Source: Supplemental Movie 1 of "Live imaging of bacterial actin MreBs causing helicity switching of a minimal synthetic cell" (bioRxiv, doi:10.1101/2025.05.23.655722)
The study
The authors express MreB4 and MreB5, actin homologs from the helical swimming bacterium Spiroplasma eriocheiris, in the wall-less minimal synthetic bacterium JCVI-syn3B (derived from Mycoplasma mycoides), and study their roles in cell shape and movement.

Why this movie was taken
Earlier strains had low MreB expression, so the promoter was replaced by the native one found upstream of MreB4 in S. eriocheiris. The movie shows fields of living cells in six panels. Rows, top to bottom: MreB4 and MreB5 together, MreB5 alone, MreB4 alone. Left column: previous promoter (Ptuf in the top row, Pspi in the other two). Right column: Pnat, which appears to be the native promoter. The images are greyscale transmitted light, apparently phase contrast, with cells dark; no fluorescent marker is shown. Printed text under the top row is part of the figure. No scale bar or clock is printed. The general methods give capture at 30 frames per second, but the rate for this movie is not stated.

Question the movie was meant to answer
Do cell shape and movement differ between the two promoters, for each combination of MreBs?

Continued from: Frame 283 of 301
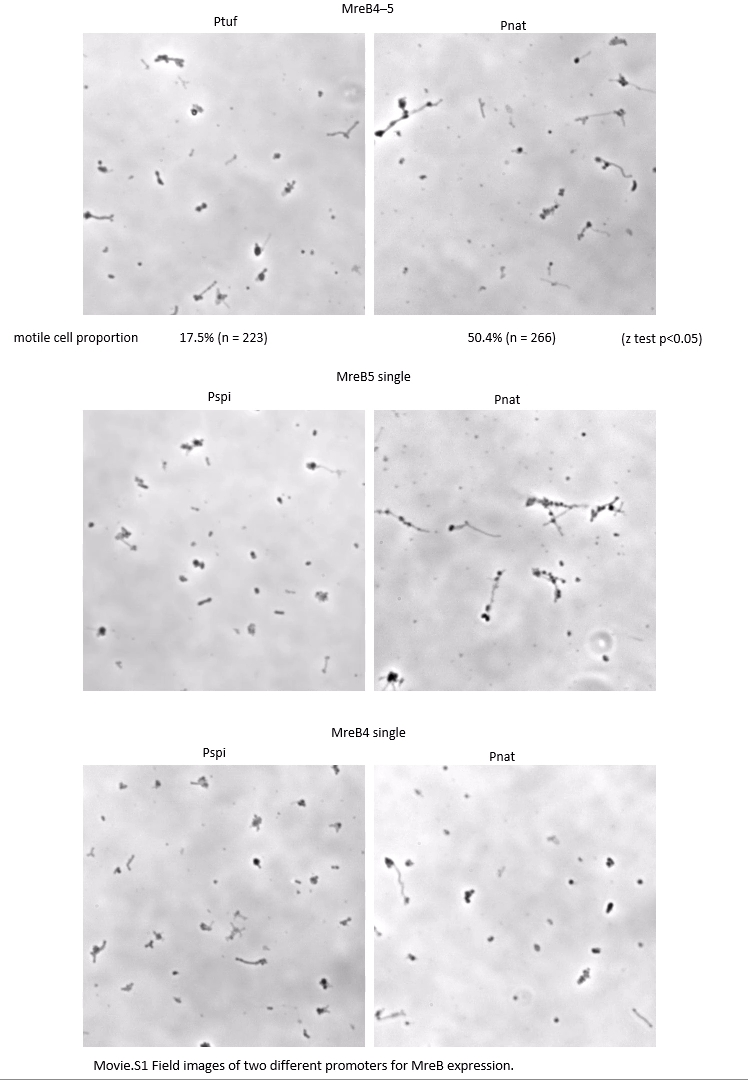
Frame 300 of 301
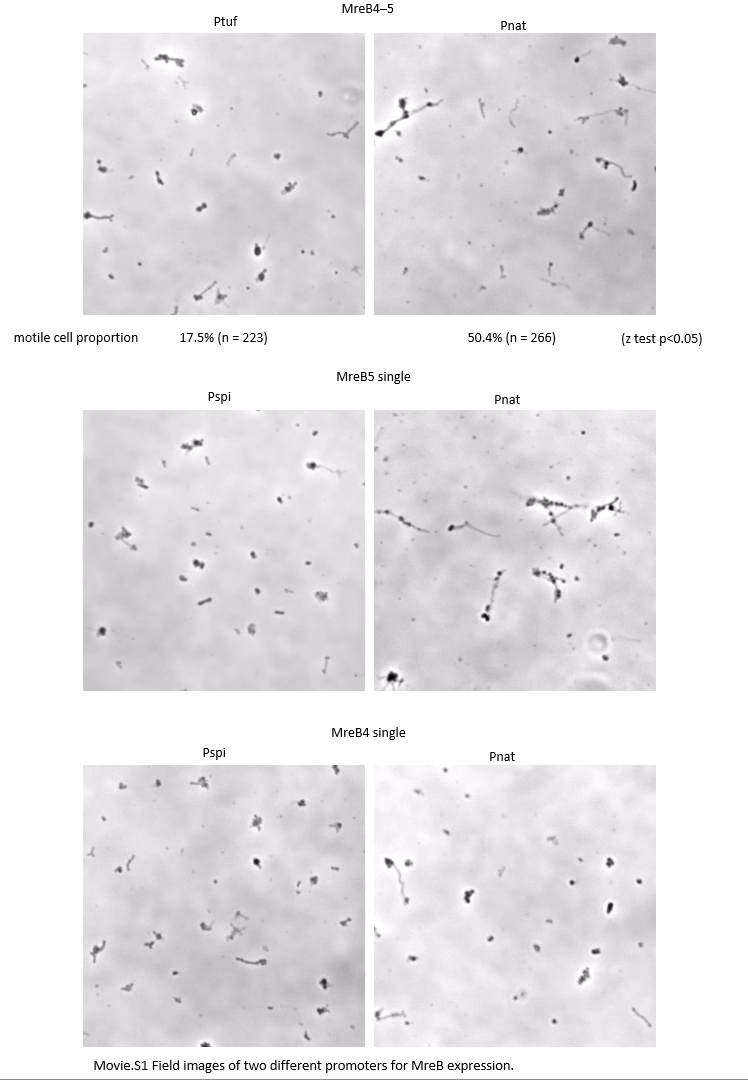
Cells with both MreBs under Pnat are still reshaping in place. The thick cell or cluster swings out its limb, gathers, and ends in a hooked form with a flat lower end. Above it, the slender cell that had folded up uncoils and again lies end to end with its neighbour in one long arc. MreB filaments changing curvature would explain the folding and uncoiling, but rotation or refocusing could contribute. The free strand near the edge hangs from the far side of its dense end. Under Ptuf, the small slender cell looks shorter and more upright again, probably by turning.

The MreB5 Pnat and MreB4 fields only repeat their opening frames.

Across the movie, repeated bending is clearest with both MreBs under Pnat, whereas MreB5 alone accompanies elongation without visible bending, though its Pnat field supplies only 89 frames before repeating. This agrees in direction with the authors' higher motile fraction. One slender Pnat cell moved about a body length before meeting its neighbour, but none of the cells followed here swam away, so their count may include in-place movement.

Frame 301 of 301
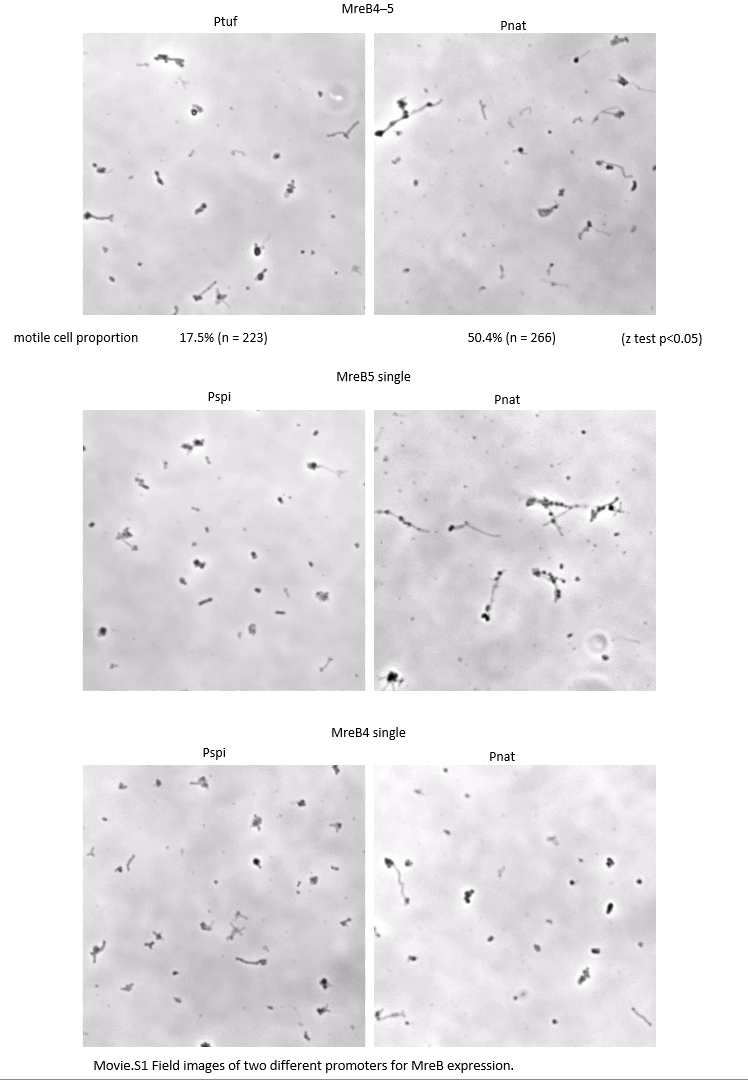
This last step does not record an act of the living cells. The two fields with both MreBs and the MreB5 Pspi field return to their opening frame. Under Pnat, the thick cell or cluster becomes the original wedge, the slender cell above it is hooked and apart from its neighbour again, and near the field edge the free strand is back against its shaft with a separate small curved body beside it. Under Ptuf, the small slender cell becomes the thin arch it was at first, and the Pspi rod regains its first angle. MreB filaments in unconnected cells have no way to switch together like this.

These three fields had run without repeating until now, so the recurring bends seen in them are real returns to similar poses. The MreB5 Pnat and both MreB4 fields do not restart here; they are partway through their fourth pass, and the straight MreB5 thread is still present beside the ring. This step adds nothing to the promoter comparison.

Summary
Syn3B has no wall, so MreB filaments beneath its membrane could set cell curvature. In Spiroplasma, switching of such filaments is thought to drive swimming. Frame times are unstated; at 30 frames per second the movie lasts about 10 s, too short for growth.

With both MreBs under Pnat, a thick cell or cluster repeatedly threw out and folded a free limb, often within a few frames (1–300). A strand freed itself from a shaft (about 66–68) and swung about its dense base, finally to the far side (to 300). One cell flicked its free tip to and fro (127–151, 268–283). A small slender cell moved about a body length, met a neighbour (about 158–168), and later folded and uncoiled (280–300). No followed cell swam away. Ptuf cells showed fewer, smaller changes, although one slender cell bent and turned throughout.

MreB5 cells under Pnat formed beaded threads that kept their outlines; short Pspi rods swung without bending, as in Brownian rotation. MreB4 cells were mostly compact and still.

The MreB5 Pnat field and both MreB4 fields repeat every 89 frames (restarting at 90, 179, 268), so they hold only about 3 s of evidence at 30 frames per second. The other three fields run unrepeated to frame 300 and restart at 301.

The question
Partly. With both MreBs, more Pnat cells are slender and visibly bend than Ptuf cells, which agrees with the printed motile fractions, 17.5% and 50.4%. Over the first 89 frames, 11 of 25 Pnat objects clearly changed appearance against 6 of 24 Ptuf objects; in the single-MreB fields it was 6 or 7 of 18–32. That count includes rotating or drifting bodies, and the difference is too small to settle the point. The motile fractions are the authors'; the movie shows mainly in-place bending. With MreB5 alone, Pnat cells form long threads whereas Pspi cells are mostly compact (frame 1 onward), but neither visibly bends. With MreB4 alone, I saw no consistent promoter difference. One field per strain, surface attachment, focus changes, unequal clip lengths and unmeasured protein levels prevent attributing these differences to MreB supply.

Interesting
1. In double-MreB Pnat cells, free parts move about fixed bases: a tip flicks (127–151) and a strand swings through most of a half-turn (66–300). In earlier syn3B cells carrying seven Spiroplasma genes, unattached parts rotated with reversals (PMC9710875), so this could be filament-driven. Confidence is high for local movement, low for its cause. Compare amplitude and rate with an ATPase-dead MreB or after energy depletion; thermal wagging should persist.

2. MreB5 threads under Pnat carry rounded bodies along their length (frame 1 onward). In earlier syn3B work, MreB5 alone left shape unchanged (PMC9710875), whereas Spiroplasma citri MreB5 made Mycoplasma capricolum helical and kinking (PMC9663586). More MreB5 might elongate cells or impair their separation, but attached neighbours or membrane swellings could look similar. The form is clear, the cause uncertain. Label membrane, DNA and MreB5, and follow growth in time-lapse.

3. An MreB4 Pnat cell has a wavy process that stays nearly unchanged (frames 1–89, then repeated). MreB4 might hold curvature without switching it, or the glass may fix the shape. Confidence is low, from one cell in a short clip. Image unattached cells in three dimensions, with MreB-free syn3B as control.

